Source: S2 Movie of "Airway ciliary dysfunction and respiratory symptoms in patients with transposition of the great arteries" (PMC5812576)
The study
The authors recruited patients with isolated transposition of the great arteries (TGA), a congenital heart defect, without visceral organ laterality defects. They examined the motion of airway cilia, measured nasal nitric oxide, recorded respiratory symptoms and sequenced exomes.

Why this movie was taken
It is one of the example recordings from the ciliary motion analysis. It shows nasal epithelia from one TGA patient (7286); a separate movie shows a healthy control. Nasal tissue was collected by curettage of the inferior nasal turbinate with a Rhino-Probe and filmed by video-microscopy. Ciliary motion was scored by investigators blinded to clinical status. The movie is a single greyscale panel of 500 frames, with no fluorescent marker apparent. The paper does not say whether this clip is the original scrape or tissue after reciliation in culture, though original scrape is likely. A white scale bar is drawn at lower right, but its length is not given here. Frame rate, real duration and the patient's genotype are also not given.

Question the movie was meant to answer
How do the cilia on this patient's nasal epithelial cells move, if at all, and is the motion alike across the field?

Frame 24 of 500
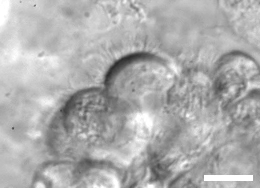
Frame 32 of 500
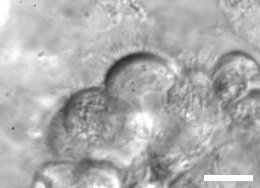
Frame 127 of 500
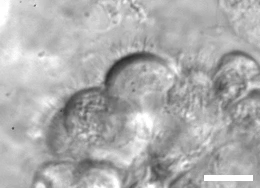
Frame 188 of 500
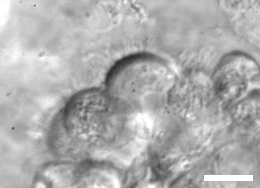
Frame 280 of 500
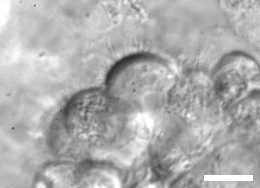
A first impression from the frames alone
Two different beat periods on what looks like one cell surface. Seen and measured in the notes: cilia on the notch-facing flank repeat about every 35 frames (301, 335, 372), while shafts on the far side swing toward the cleft about every 26 frames (48, 75, 101, 127). Crown cilia between them show only a weak, slow rhythm. In general, closely packed cilia on one multiciliated cell couple strongly through fluid and the shared apical cytoskeleton, so they would be expected to share a frequency more readily than cilia on separate cells. If this dome is one cell, frequency locking has failed within it. Inference: ballooning of the membrane may have spread the basal bodies and weakened mechanical coupling, or local ATP, calcium or load may differ. The simpler alternative is that far-side cilia belong to a neighbouring cell behind the dome. The two periods were also measured over different parts of the movie.

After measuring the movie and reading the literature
Cilia on one dome beat at different rates
On one dome-shaped nasal cell surface from one heart-defect patient, cilia on a flank repeat about every 36 frames while one thin cilium or bundle on the opposite shoulder swept past 19 times about 25 frames apart, but the film cannot show that both belong to one cell, and the authors already score this patient's cilia as asynchronous.

Whether cilia on one dome-shaped cell have lost frequency locking cannot be tested here: it needs a membrane label. What can be tested is whether the periods differ in matched windows.

On this one dome, they do, with limits. Flank cilia repeat at 36, 35 and 36 frames by third, but the first third is weak (0.12), and a box on the same flank gives a weak 32-33 early. On the far shoulder a thin dark shaft sweeps toward the cleft in about eight frames. By eye, unblinded, I read 19 passes, 25.2 ± 2.4 frames apart. A template made from the other half of the film found 15 events; 14 lay within two frames of the 19 passes, and 4 passes were missed. Its middle third favoured 52 frames over 27, two of eight control arcs gave 26-27, and an earlier slope detector failed.

The film has compression jumps every 24 frames and near-repeats about every 25. The shaft's timing slid through a full compression cycle in the first half but stayed close to it from frame 290. A moving shaft is hard to explain by compression, so I judge an artefact unlikely, not excluded.

The two-zone picture is too simple. Patches around the shaft do not share its rhythm, and no area was phase-locked to it above surrogates: it is one cilium or thin bundle. The notch repeats at 30-31, like the lower dome, and the crown weakly at 39-49.

Averaged over the passes, the shaft's lower end meets the dome's projected edge. That fits one cell, but equally a cell behind it. Differing patches appear in 2 of 5 other movies (S3, S4); the control is nearly uniform except at one edge, and S5 and S7 were untestable.

The paper calls this film stiff, dyskinetic and partly immotile and scores the patient asynchronous/dyskinetic, incomplete and stiff, without mapping periods. The nearest study opened, zebrafish nose, finds patchy frequencies, with one cell's cilia at similar rates, which favours overlapping cells. Sampling causes dyskinesia in healthy people too.

Seen: different periods around one rim in one film, of a patient already scored asynchronous. Untested: that one cell carries both, and any cause, including ballooning, ATP, calcium or sampling damage. I put one-cell unlocking at 0.3.

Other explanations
1. Overlapping cells in projection, 0.6. For: clumped tissue; notch cilia share the lower dome's 31; S3's patches are each nearly uniform but differ; zebrafish cells match their frequency patch. Against: the shaft's lower end meets the dome edge, which projection cannot settle. Needs a membrane label; not possible here.
2. Compression or repeated frames creating the ~25-frame timing, or misreading by eye, 0.1. For: 24-frame jumps and ~25-frame near-repeats, close alignment from 290 to 478, unblinded reading, partial detector. Against: a shaft moves over ~8 frames, and timing slid a full codec cycle in the first half.
3. One common period in matched windows, 0.07 (overlaps with rival 2). Against: flank 35-36 and shoulder ~24-25 in the last two thirds. For: the early flank box gives a weak 32-33, narrowing the early difference.
4. Ballooning that spreads basal bodies, or ATP, calcium or load gradients: untested, about 0.1 as a cause. The order 31, ~36, 39-49, 25 is not one gradient.
5. Sampling damage (secondary dyskinesia): untested as a cause and compatible with the leading explanation; PMC3934921 reports it is frequent in healthy people, and S1 Table does not mark 7286 as re-tested after reciliation.

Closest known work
Nearest: PMC9940908 (opened at passages), zebrafish nose. Same: frequency is heterogeneous and patchy, limiting synchrony to local domains. Differs: sparse labelling there suggests cilia on one cell beat at a similar frequency, which favours the overlapping-cell rival; healthy fish tissue. What is left as new: only a measured mosaic around one rim in one patient's film; within-cell unlocking is not shown.
PMC3934921 (opened at passages): human nasal brushings; dyskinesia includes uncoordinated or asynchronous beating, and sampling causes it in healthy people. No period map in the passages read.
PMC5364668 (opened at passages): PCD samples scored asynchronous or stiff and asynchronous; no within-cell periods in the passages read.
PMC6467870 (opened, search words gave no match): by its abstract, collective beating and coordination in airway cells.
PMC5812576 (source).

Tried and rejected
FFT period map: broad multi-peak rim spectra, no reliable single period. Slope-template detector: missed passes plain in the kymograph and gave lag 53; unfit as a test, but reported. Event-template detector: 14 of 15 events match the hand list, 4 of 19 missed, two control arcs at 26-27. Phase-lock map: null. First block-period script crashed and was rerun with changed thresholds. S5 and S7 maps rejected as wobble. Codec artefact examined and judged unlikely, not excluded for the second half.

